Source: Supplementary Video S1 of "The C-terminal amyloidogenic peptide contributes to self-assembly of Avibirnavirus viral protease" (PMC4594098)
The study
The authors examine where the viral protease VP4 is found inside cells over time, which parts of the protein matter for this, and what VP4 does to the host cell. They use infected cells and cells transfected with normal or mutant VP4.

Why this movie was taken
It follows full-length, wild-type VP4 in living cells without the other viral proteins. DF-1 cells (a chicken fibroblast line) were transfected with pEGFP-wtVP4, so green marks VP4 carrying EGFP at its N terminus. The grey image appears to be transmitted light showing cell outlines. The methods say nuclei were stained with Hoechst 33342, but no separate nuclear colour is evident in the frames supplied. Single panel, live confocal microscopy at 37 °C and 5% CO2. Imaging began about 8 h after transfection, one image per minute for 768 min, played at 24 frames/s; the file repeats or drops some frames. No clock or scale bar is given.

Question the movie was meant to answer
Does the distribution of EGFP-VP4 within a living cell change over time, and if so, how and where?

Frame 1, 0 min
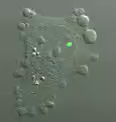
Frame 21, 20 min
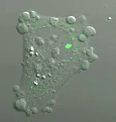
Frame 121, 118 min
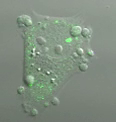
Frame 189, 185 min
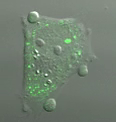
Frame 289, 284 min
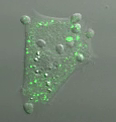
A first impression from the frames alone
One constant focus in the nuclear outline, about forty puncta in the cytoplasm: two assembly regimes in one cell. Seen: the focus is bright at 0 min and shows no clear growth, while cytoplasmic VP4 goes from barely visible to abundant puncta that brighten and regroup. No second focus of that size appears within the nuclear outline and no exchange is visible. Inference: the focus may have taken up an early nuclear supply that then stopped, for example because cytoplasmic assemblies capture new VP4 before import. It might also have been trapped when the envelope re-formed after a division before imaging. A pool that stays fixed while total VP4 rises is hard to explain by simple equilibrium with all of the cell's soluble VP4.

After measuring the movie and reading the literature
Viral protease's nuclear clump grows, then levels off
In the one filmed cell, a single clump of a viral protease in the nuclear outline was present before the cytoplasm filled with dots and its imaged area grew about 1.4- to 1.5-fold over the first hours before levelling off, so it was not constant; the paper's own fixed-cell picture already shows a few nuclear rods beside many cytoplasmic dots.

This rests on one cell. Total mass and exchange with the cytoplasm cannot be measured, because the focus is clipped and imaged in one plane.

VP4 is the protease of a chicken virus, and by itself it assembles into large bodies in cytoplasm and nucleus. The first reader saw one bright focus in the nuclear outline that seemed not to change while the cytoplasm filled with puncta, and inferred a nuclear pool closed off from new VP4.

The contrast in number and timing is real. The focus is there in the first frame and keeps a steady position relative to two nucleoli, so it moves with the nucleus. No second intranuclear peak appeared in any of 387 scored frames, while peaks in the whole cell rose from one to about 33 and the focus's share of visible green fell from 93% to 7%.

Constancy fails for the first half. The core is clipped from the start, so the eye cannot see it brighten, but its area can be measured below the clip. It rises from 22.3 to 33.2 px between frames 11-60 and 480-560, at three thresholds and at matched clipping ceilings. Over frames 11-315, before any jump, both axes lengthen together and the edge does not steadily soften, which a tilting or blurring rod would not readily produce. Against continued growth, the area levels off after about frame 450 and drifts slightly down after 585. At frame 583 the display changes and everything seems to dim, so the late focus looks as small as the early one. Area also correlates weakly with image contrast, so a part of the growth may be optical.

The simplest account is that VP4 nucleates early in the nucleus, that body enlarges and then levels off, and the cytoplasm, where VP4 is made, starts many more. Since cytoplasmic green also stops rising at about that time, no special nuclear block is needed. Interrupted import and trapping after division are untested. The other movie shows a non-assembling mutant, diffuse in nucleus and cytoplasm, and cannot test growth.

The paper already shows the pattern: Fig. 2e has two nuclear rods over fine cytoplasmic grains at 6 h and a few rods per nucleus among many cytoplasmic dots at 12 h. Its text says this movie shows gradual aggregation in both compartments. Another cell has many small nuclear dots, so one focus is not a rule. All eight figures and the supplement were checked. What remains new is the measurement of one focus in one low-resolution cell, and I score it low.

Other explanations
(a) Reader's version, nuclear supply stopped before imaging so the pool is fixed. Contradicted by growth over frames 11-315 unless that growth is optical; about 0.15. A weaker version, supply or growth stopping later, around frame 450, fits the plateau and is not excluded; but cytoplasmic green also plateaus then, so no special nuclear block is needed.
(b) Rotation or focus drift of a fixed rod. Tilting would not lengthen both axes together, and edges did not soften steadily, so it is unlikely for frames 11-315. It may explain frames 450-583, where the long axis falls and the short axis rises (-0.49 and +0.37 px per 100 frames). About 0.15, overlapping with (a).
(c) Brightening of a fixed-size, partly clipped object, by display scaling or gain. Off-cell chroma is flat and matched ceilings keep the growth, but a gain change seen only where there is signal cannot be excluded. Real brightening would also mean more VP4. Scaling artefact about 0.1.
(d) Trapped when the envelope re-formed after division: not testable, no division is filmed and imaging starts about 8 h after transfection. The 6 h fixed cell has rods in an interphase nucleus, which shows early presence, not route.
(e) Focus above, below or in a fold of the nucleus: its fixed offset from the nucleoli and the DAPI-overlapping rods in Fig. 2e make this unlikely; about 0.1.

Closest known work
NEAREST: PMC4594098 (source, opened): same construct and the same pattern in fixed cells (Fig. 2e), and the text says both compartments aggregate gradually. What is left as new: only the tracked growth and plateau of one nuclear focus in one cell.
PMC4457844 (opened, passages): same group; EGFP-VP4 and phospho-mutants form masses in transfected cells, rods and needles in infection; no nuclear-versus-cytoplasmic kinetics.
PMC4458279 (opened, passages): HA-VP4 forms tubule-like particles in DF-1 cytoplasm; no nuclear focus kinetics.
PMC192358 (Granzow 1997; not in the open collection): known only through citations as the report of VP4 tubules in cytoplasm and nucleus.
PMC8589980 (opened, passages): nuclear and cytoplasmic huntingtin inclusions differ in composition and structure; different protein.
PMC8368079 (opened, passages): a huntingtin inclusion in yeast grows with cytoplasmic concentration from a stable core; different organism and compartment.
PMC10541124 (opened, passages): synthetic cytoplasmic condensates; mentions that chromatin can frustrate growth of nuclear condensates.
PMC2488365 (not opened, seen in search): intranuclear crystals of adenovirus penton protein; same broad class.

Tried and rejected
Brightness as a growth measure: rejected, G is clipped from frame 1. Watershed area at a low threshold gave more growth (33 to 62 px) but was not used, because neighbours inflate low-threshold areas around frames 401-480. Frames after 583 are not compared with earlier ones because of the display jump; within that window there is no growth. My earlier statement that the focus rounds up was dropped: aspect ratio returns to 1.4 and both axes grew equally before 315. Diffuse nucleoplasmic green as evidence of import: rejected as confounded. Correlation with cytoplasmic green (0.80) is not evidence of exchange, both rise with time. Exchange events were not counted: a large mass approaches near frame 461, beyond the resolution.

